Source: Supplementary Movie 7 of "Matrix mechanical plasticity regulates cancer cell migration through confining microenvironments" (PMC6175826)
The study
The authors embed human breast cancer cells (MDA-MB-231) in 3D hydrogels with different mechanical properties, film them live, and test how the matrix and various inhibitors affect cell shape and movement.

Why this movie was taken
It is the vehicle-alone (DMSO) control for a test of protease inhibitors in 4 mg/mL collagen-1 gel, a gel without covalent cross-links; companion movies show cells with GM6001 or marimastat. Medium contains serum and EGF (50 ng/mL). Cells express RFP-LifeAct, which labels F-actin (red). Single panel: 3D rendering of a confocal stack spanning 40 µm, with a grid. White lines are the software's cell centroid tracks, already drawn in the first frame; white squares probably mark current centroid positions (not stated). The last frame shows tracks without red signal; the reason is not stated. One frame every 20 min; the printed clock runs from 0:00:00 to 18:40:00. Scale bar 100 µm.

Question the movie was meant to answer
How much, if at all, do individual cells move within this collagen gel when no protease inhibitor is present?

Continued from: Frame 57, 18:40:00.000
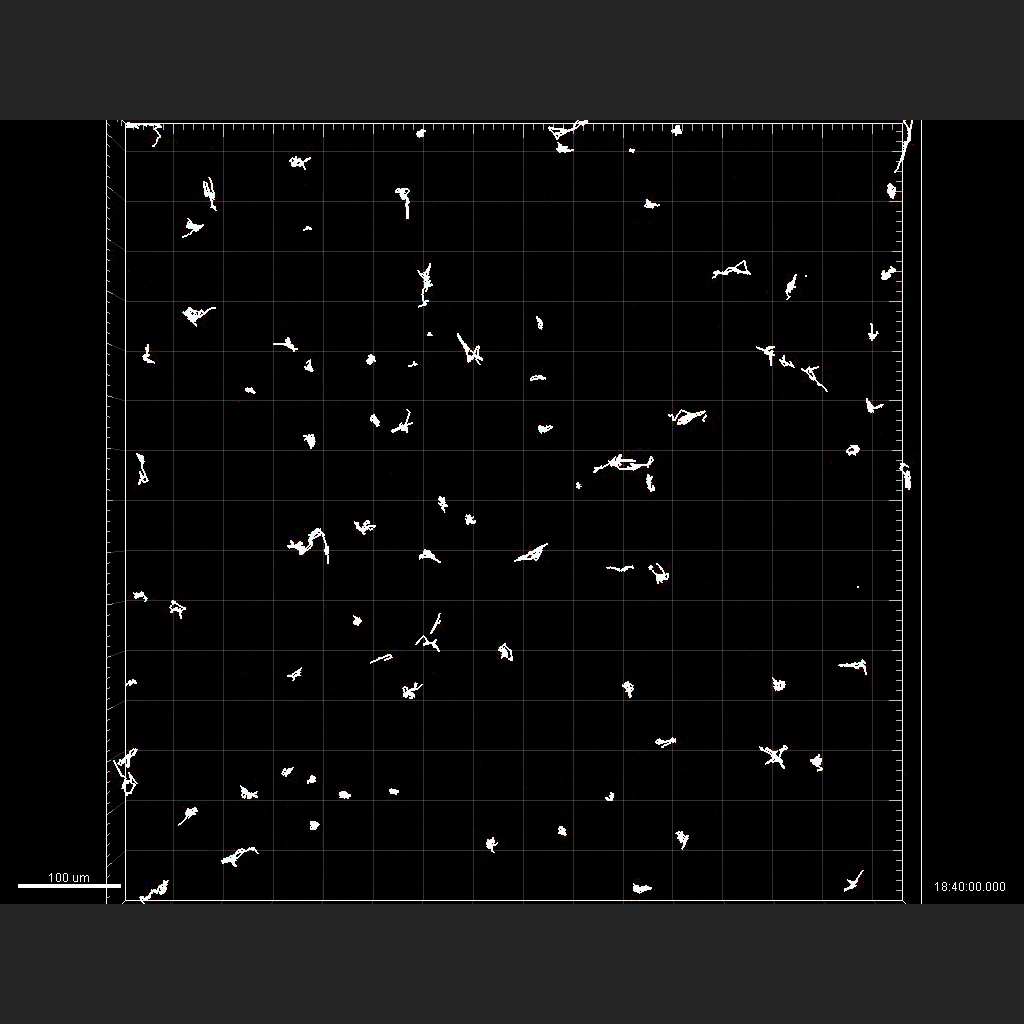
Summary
MDA-MB-231 cells in collagen polymerise actin into protrusions, which must grip fibrils while actomyosin pulls the body forward; here LifeAct shows only the actin side. From 0:00 to 18:20 rounded and elongated cells coexisted and interconverted. Some processes came and went within an hour, while others lasted five hours or more, usually with little body movement either way. The long lower-left spindle cell lost its upper process by 1:40, redirected its lower one at about 4:00 and reduced it to a nub by 9:20, grew a new arm by 9:40, lost it by 10:20, and stayed in place. Processes spanning about 100 µm near 7:00 ended in retraction. A bottom-edge arm reached the cell above by 16:40 and withdrew by 17:00. An upper-left cell's apparent 20 µm advance at 3:20 had reversed by 4:40. Few bodies clearly left their sites: two central bodies separated around 13:20–14:40, and an upper-right body moved along its own process from about 13:00, ending by 17:20 as two bodies, one some 35 µm from the start. Weak anchorage or yielding fibrils probably limited travel. LifeAct disappeared everywhere at 18:40, probably missing image data.

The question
Individual cells move, but mostly locally. Bodies keep nearly the same neighbours and positions at 0:00, 4:40, 9:40 and 16:40; one round upper-central cell stays within a few micrometres. The bare tracks at 18:40 mostly span about 10–25 µm (median about 20 µm), and a few reach 40–60 µm, often doubling back.

The movie answers the question partly. Limited travel is clear, but exact distances are not: centroids follow redistributing actin, tracks may follow process tips or join adjacent bodies, some cells are untracked, and movement in depth is unresolved. LifeAct also dims by roughly a third in the first hours, so some early losses of faint processes may be fading. As a control, it cannot alone show whether proteases support the movement that occurs. Track spans in the companion GM6001 and marimastat movies are similar (medians about 22 and 21 µm), which suggests that MMP activity does not set this limit, though one field per condition is weak evidence.

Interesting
1. Cells sustain or renew protrusions without travelling. Adhesions may slip, or fibrils may yield without supporting the body. The uncoupling is well supported; its cause is a guess. The upper-right body that did follow its process shows the coupling can work. Imaging collagen and adhesions together, and measuring fibril displacement while changing cross-linking or myosin activity, would separate these.

2. Two central bodies replace one LifeAct mass and by 16:40 lie about 60 µm apart, with the original site empty. The mass was smoothly round at 8:00–8:20 and broader afterwards, which would suit a division followed by slow separation, but rounding is common here and overlapping cells would look the same. Three other sites, right of centre and upper right, also resolve into two bodies; one of them had already parted and merged earlier, favouring overlap there. Separation is fairly certain, its origin is not. A nuclear marker filmed every few minutes would decide.

3. Long processes sometimes point toward neighbours, near 7:00, 14:40 and 16:40. In other work, pairs of these cells within about 80 µm bundled the collagen between them, even with MMPs inhibited [PMC5635002], so cells here may follow such bundles, or line up by chance. My confidence is low. Fibril imaging, comparison with randomised cell positions, and cutting one process while tracking the fibrils and the neighbour would test this.

